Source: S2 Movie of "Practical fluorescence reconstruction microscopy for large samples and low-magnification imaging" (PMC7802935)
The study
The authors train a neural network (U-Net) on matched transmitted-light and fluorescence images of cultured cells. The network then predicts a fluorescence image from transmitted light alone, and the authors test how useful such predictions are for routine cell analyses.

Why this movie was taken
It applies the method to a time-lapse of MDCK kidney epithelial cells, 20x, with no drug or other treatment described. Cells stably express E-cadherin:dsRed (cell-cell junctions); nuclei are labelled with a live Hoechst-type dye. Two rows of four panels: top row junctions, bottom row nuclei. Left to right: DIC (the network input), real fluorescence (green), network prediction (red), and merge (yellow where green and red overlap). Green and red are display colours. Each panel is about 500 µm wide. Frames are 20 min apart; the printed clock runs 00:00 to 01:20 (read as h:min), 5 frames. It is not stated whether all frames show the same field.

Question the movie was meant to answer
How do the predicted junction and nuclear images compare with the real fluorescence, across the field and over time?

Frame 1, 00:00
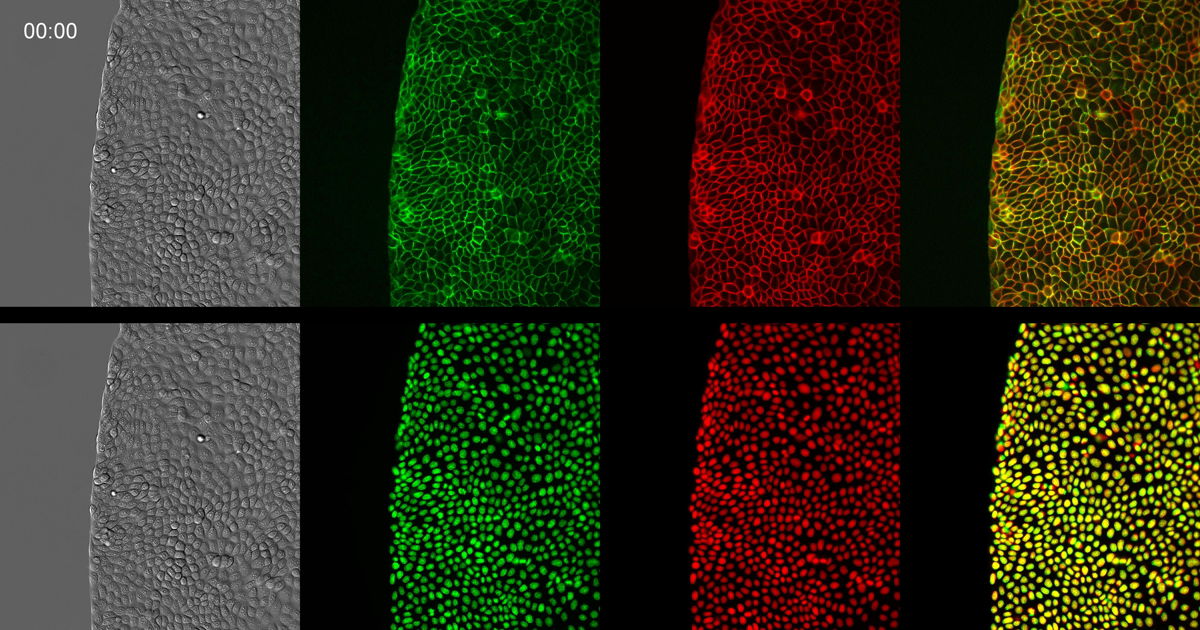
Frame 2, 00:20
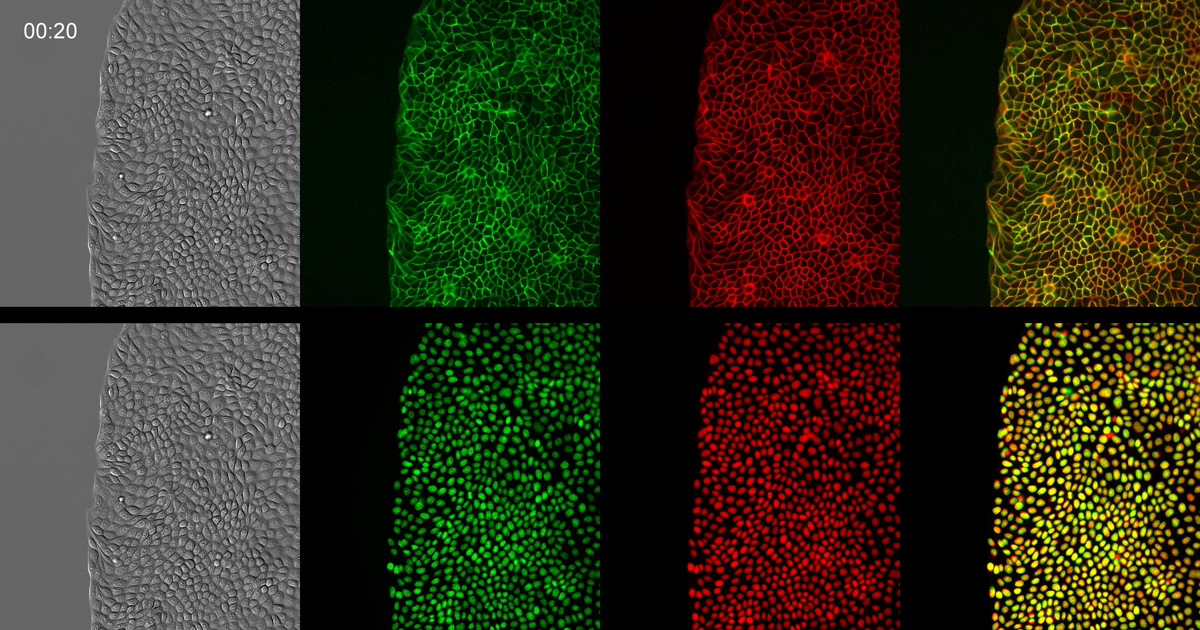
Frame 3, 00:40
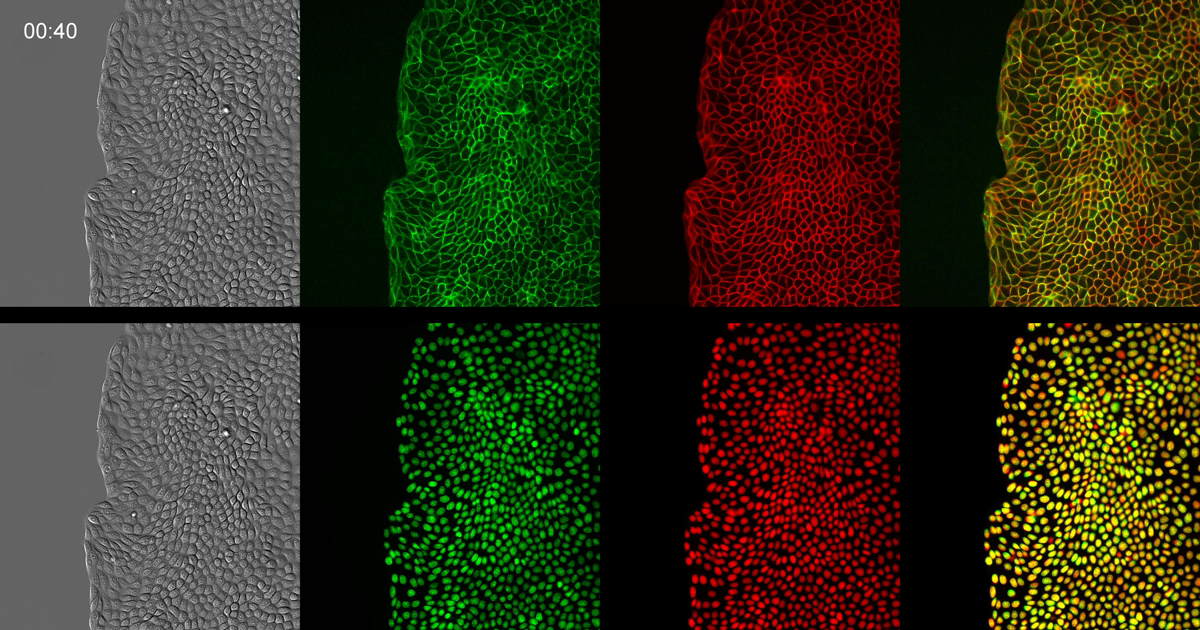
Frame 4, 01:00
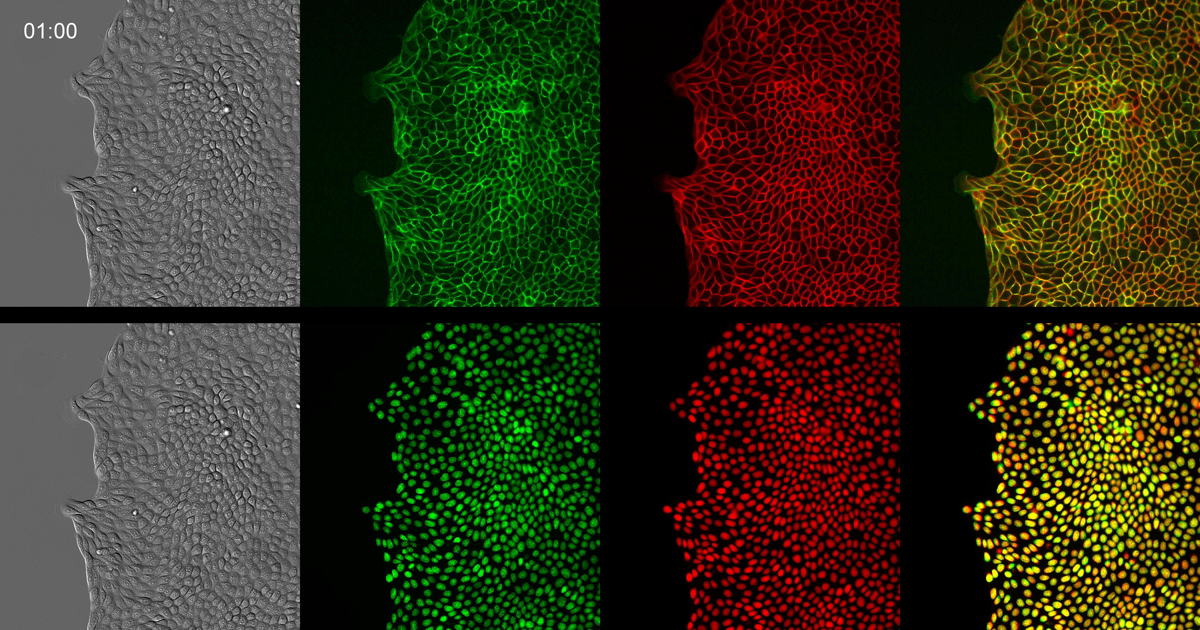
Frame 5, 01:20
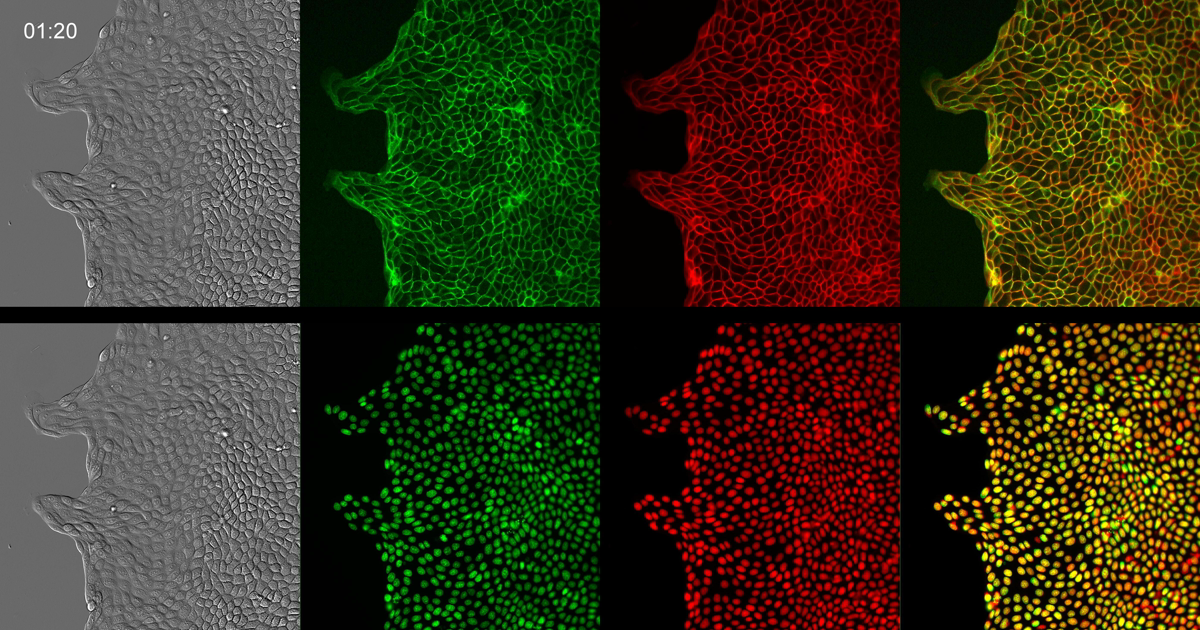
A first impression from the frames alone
The margin retracts locally before two fingers break out. Seen: the margin is smooth at 00:00 and slightly bulged at 00:20. At 00:40 the edge beside the lobe draws back about 20 µm while the lobe gains less than 10 µm. At 01:00 and 01:20 tips grow on both sides of the retracted stretch, which becomes a nearly stationary concave arc. Inference: an edge contraction may come first and partition the margin, so that protrusion escapes at its two ends instead of leaders simply pulling out of a passive edge. Known: contractile actomyosin cables restrain new leaders in other MDCK sheets. The order retraction, then fingers, is the unusual part. It is one field and one pair of fingers.

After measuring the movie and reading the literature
One notch retracts beside a budding finger
In one field of one kidney-cell sheet, a single 50 µm stretch of the free edge drew back about 14-20 µm before two fingers of cells grew out, but it touches only one of the two fingers, lies next to an edge that already had a step, and was soon moving forward again.

The test that would decide the proposed mechanism cannot be made here: there is no actin, myosin or force signal, and five frames. What can be tested is the geometry and order, and most of that came out against it.

When a confined MDCK sheet gains free space, its smooth edge breaks into fingers. The first reader proposed that the edge first contracts and divides itself, leaving fingers to escape at either end.

One retraction is real. Traces from DIC and E-cadherin agree that about 50 µm of margin moved inward between 00:20 and 00:40, by 14-16 µm on average and up to 20 µm, while the remote edge moved under 2 µm. The adjoining lobe gained 4-7 µm.

It adjoins 1 of 2 fingers. The upper finger appeared 115-120 µm from its nearest end, on an edge that had not moved. At 00:20 the lower site already showed a step with elongated cells fanning toward it, although its measured advance was only 3-4 µm. The arc then advanced 17-30 µm by 01:20, against 6-7 µm for the remote edge. So it is neither two-ended nor stationary.

In the first interval, tissue about 90-180 µm behind the notch had already shifted inward by 17-25 µm, above a wrong-row control. This suggests movement of the sheet rather than of the edge alone. Against this reading, a weaker inward shift was also significant behind the margin below, which did not retract, and thinning of the front was not confined to the notch. The cause of the notch therefore stays open.

In S1, the other MDCK movie, 0 clear cases were found among 9-10 fingers. Two small drops did precede nearby growth, near noise, and the tests detect only 17-30% of 20 µm dents. S1 argues against large dents but cannot exclude the size seen here.

Timing is uncertain. At 20 min per frame tips would move 145-225 µm/h, several times S1 or a related study, and the paper's clocks and Methods disagree.

The source figures seen show no time course of this margin. The nearest paper opened, PMC6110746, finds raised traction and tension behind future MDCK leaders before they appear, and similar leader spacing. What is left is one one-sided edge retraction beside one finger in one field, of unknown cause.

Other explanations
1. Edge (cable) contraction first, partitioning the margin: about 10%. For: the stretch lies between the two fingers and precedes both visible outgrowths; in S1, 2 of 11 small edge drops (-10 and -12 µm, near noise) came before any neighbour had advanced and were followed by 67 and 87 µm growth nearby. Against: 1 of 2 fingers adjacent; step at 00:20; inward flow seen before the main edge step; re-advance. Mechanism untested.

2. The forming lower finger pulls its neighbours back: about 25%. For: adjacency, fan of elongated cells, step at 00:20; 9 of 11 S1 drops followed a neighbour's advance of at least 26 µm, though these are near noise and overlapping; only 2 of the 3 events survive as post-advance in a second edge tracker, the third having an implausible -104 µm own displacement. Against: the lobe gains 4-7 µm while the notch loses 14-20 µm.

3. Drift or tracing artefact: about 3%. Against: independent channels agree and the remote edge is still.

4. Other or undetermined: about 12%. Includes undersampling: at 20 min/frame tips would move about 145-225 µm/h, against about 30 µm/h for the leading 1% of the edge in S1 and about 30 µm/h mean edge speed in PMC7498264. The real interval may be longer (inference), hiding protrusions between frames.

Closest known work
Nearest: PMC6110746 (Nat Commun 2018; opened). In MDCK and HaCaT sheets, traction and tension rise 2-6 cell layers behind a future leader before any leader trait; leaders lie 162 ± 30 µm apart. Same: activity behind the margin precedes fingers; the two tips here are about 150-177 µm apart. Differs: forces measured there; no edge retraction before fingers in the passages read. Left as new here: only a single one-sided edge retraction beside one finger.

PMC7498264 (eLife 2020; opened by keyword): freely expanding MDCK sheets form finger-like protrusions in the first 20 h, edge speed about 30 µm/h. Same assay type; no retraction-first order in the passages read.

PMC3167843 (opened by keyword): an epithelial sheet retracts over 100 µm deep after denudation or local loss of contractility. Same: inward movement many cells deep. Differs: triggered; fingers not prevalent.

PMC10482382 and PMC12527913 (abstracts only, a check, not opened): crawling at convex and actin cable or purse-string at concave edges. Differs: not a time order of retraction and fingers.

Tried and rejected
1. Single-window flow (48 px) was incoherent near the margin; strip averages with a wrong-row control worked only behind the edge. Edge cells themselves were not tracked.

2. S1, first edge tracker: fingers with a flank drop of at least 12 µm before onset 1 of 9, 1 of 9 and 0 of 10 (sets at frames 10, 13, 16), rotated control 0.02-0.04, P = 0.18, 0.24, 1.0. Such drops were slightly commoner near fingers than far (0.025 vs 0, 0.038 vs 0.022, 0.049 vs 0.029), which leans toward the reader's idea but was not shown significant. Positive control: 17% of 20 µm dents detected.

3. S1, second tracker: 30% of 20 µm, 73% of 30 µm and 83% of 40 µm dents (80 µm wide) detected, no hits at baseline; 3 events, 0 counted as preceding a neighbour's 15 µm advance with a finger later at 40 µm or more, one being a likely tracking failure at the borderline. This tracker had large frame-to-frame jumps (SD 31 µm) before filtering. Reading: large dents before fingers are not evident; 20 µm dents cannot be excluded.

4. Density maps: no change confined to the notch.

